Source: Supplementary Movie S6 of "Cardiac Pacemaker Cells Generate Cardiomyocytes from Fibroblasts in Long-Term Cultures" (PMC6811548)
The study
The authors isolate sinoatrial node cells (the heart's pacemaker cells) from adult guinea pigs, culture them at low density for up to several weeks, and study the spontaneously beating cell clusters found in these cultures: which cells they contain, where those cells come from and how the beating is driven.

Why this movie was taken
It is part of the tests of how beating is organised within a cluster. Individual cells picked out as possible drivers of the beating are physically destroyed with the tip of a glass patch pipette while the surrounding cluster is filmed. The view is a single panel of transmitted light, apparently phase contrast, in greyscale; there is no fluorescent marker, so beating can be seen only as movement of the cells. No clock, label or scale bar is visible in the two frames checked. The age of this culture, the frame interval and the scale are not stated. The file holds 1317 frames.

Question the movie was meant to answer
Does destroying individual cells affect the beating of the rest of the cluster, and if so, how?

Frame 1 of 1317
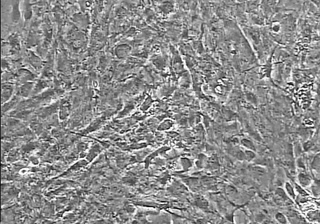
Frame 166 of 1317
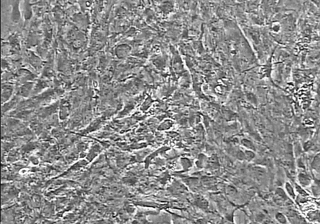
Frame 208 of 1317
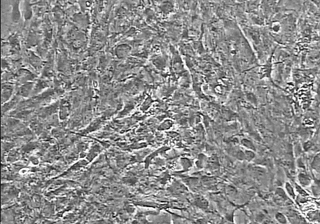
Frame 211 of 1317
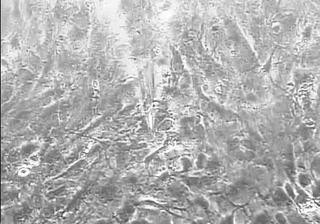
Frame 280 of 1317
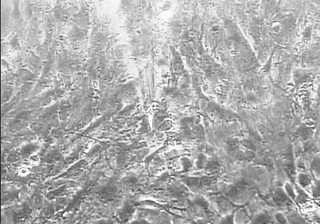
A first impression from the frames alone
Rate does not follow territory size, and the smallest survivor is fastest. Seen: beats come every 11 frames or so in the intact cluster, about 12 in the first surviving arm and about 9 in the strip. Established: coupled pacemaker cells share one rate, and passive or slower neighbours load faster ones. Inference: a fast strip may have been held back first by the cluster and then by the arm, so 'the fastest cell leads' fails here. Partial depolarisation by the wound or released transmitter are rivals. The file holds only about one distinct image per 3 frames, so each beat has just 3-4 images; differing playback rates between clips, or aliasing of a faster beat, could produce or reverse the trend.

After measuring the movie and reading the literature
Smallest surviving patch of heart cells beat fastest
As pacemaker-like cells in one beating heart-cell cluster were crushed in turn, the rhythm first slowed and then, in the last narrow strip, sped up; the authors already plot this, and the movie adds that survivors stopped or nearly stopped after each crush and that the strip had slowed again by its next clip.

What cannot be tested comes first: there is one cluster, no voltage or coupling record, no clock, no continuous recording of any restart, and no other movie of the procedure. Mechanism is therefore open.

The rate observation is real. At an assumed ten images per second the intact cluster beats at 162.6 bpm, the arm surviving the first crush at 145.5, and the narrow strip surviving the second at about 206. The beating area falls from about 7,100 to 250 pixels, and quiet regions show no beat. Aliasing is unlikely: contraction is faster than relaxation in 8 of 8 fits, though the asymmetry is modest, and two of three rates agree with the authors' own counts. The strip rate is 7-8% below theirs; I cannot say why.

The result is already in print. Supplementary Fig. S2b plots about 160, 147, 224 and zero bpm, beside an outline of the three territories. The main text mentions only slowing. Control clusters in Fig. 3B-c span roughly 165-270 bpm, so the strip's rate is within the ordinary range.

The proposed cause, a fast strip held back by its neighbours, is only partly supported. Freeing nodal tissue from atrial muscle is known to speed it, and cardiomyocyte clusters speed up on separation. But after the first crush every territory was still for about five seconds. After the second, the arm was still while the strip gave two isolated twitches about two seconds apart; I had missed these with a whole-region measure. They show strip and arm no longer beating together, and that the strip did not speed up at once. In the next clip it ran at about 206 bpm, and in the one after at about 167, close to the original cluster. The arm likewise changed, from 145.5 to about 154. Both later clips contain the pipette; its presence did not alter the intact cluster, but that is a single comparison.

My best reading, about 50% and inferred, is separation into pieces plus a passing injury state. Survivors of the first crush came back slower, which counts against injury alone as a cause of speeding. Temporary arrest after killing one cardiomyocyte is known. What remains unreported in the passages I read is small: the pauses, two strip twitches and an unsteady strip rate, in one cluster.

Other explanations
1. Pure unloading of a strip that was always fast (about 20%). For: order of rates; known electrotonic suppression. Against: no immediate speed-up in 1 of 1 case (two twitches in about 5 s); later about 167 bpm.
2. Pure transient injury effect, such as depolarisation, calcium load or transmitter (about 15%). For: pause, fast phase, lower rate; killing one cardiomyocyte raises calcium in neighbours and temporarily stops beating. Against: survivors of crush 1 were slower.
3. Pipette contact, or medium/temperature/time between clips (about 11%). For: every deviant arm or strip rate is in a pipette clip, and clip gaps are unknown. Against: the intact cluster was unchanged by the pipette (162.6 against 163.2 bpm), but that is one comparison.
4. Playback-rate differences (about 4%). For: my strip rate is 7-8% below the plotted one, about 224. Against: the other two rates match, and the published counts came from the original video.
5. Aliasing: very unlikely.

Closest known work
PMC6811548 (source, opened): same cluster, same rate sequence plotted; no loading explanation in the passages read.
PMC8178324 (opened, passages; nearest on principle): joined cardiomyocyte clusters beat slower than either alone and speed up on separation, the smaller being faster. Differs: other cell types, no crushing.
PMC3997424 (opened, passages): cites faster beating of the sinoatrial node when cut from atrial muscle, and reproduces it in a model.
PMC5684290 (opened, passages): coupled cells follow the more stable, not the faster, cell.
PMC7771078 (opened, passages): killing one cardiomyocyte temporarily stops neighbours; nearest to the pauses here. Differs: laser, rat embryonic cells; beat frequency effects left for later.
Left as new: only the pause, two strip twitches, and fast-then-slower strip rate in this one cluster of pacemaker-derived tissue.

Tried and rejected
- My own first claim of whole-cluster silence after both crushes: refuted for crush 2 by local projection.
- Arm rate of about 160 bpm in 613-688: fit included silent images; refit gives 153-156.
- Raw frame differences and mean pixel spectra: swamped by compression noise and glitches about every 90 frames.
- Background flicker as a clock: too coarse and possibly from the encoder.
- Rates from S3, S4, S7 as controls: dominated by slow trends or non-beating material.

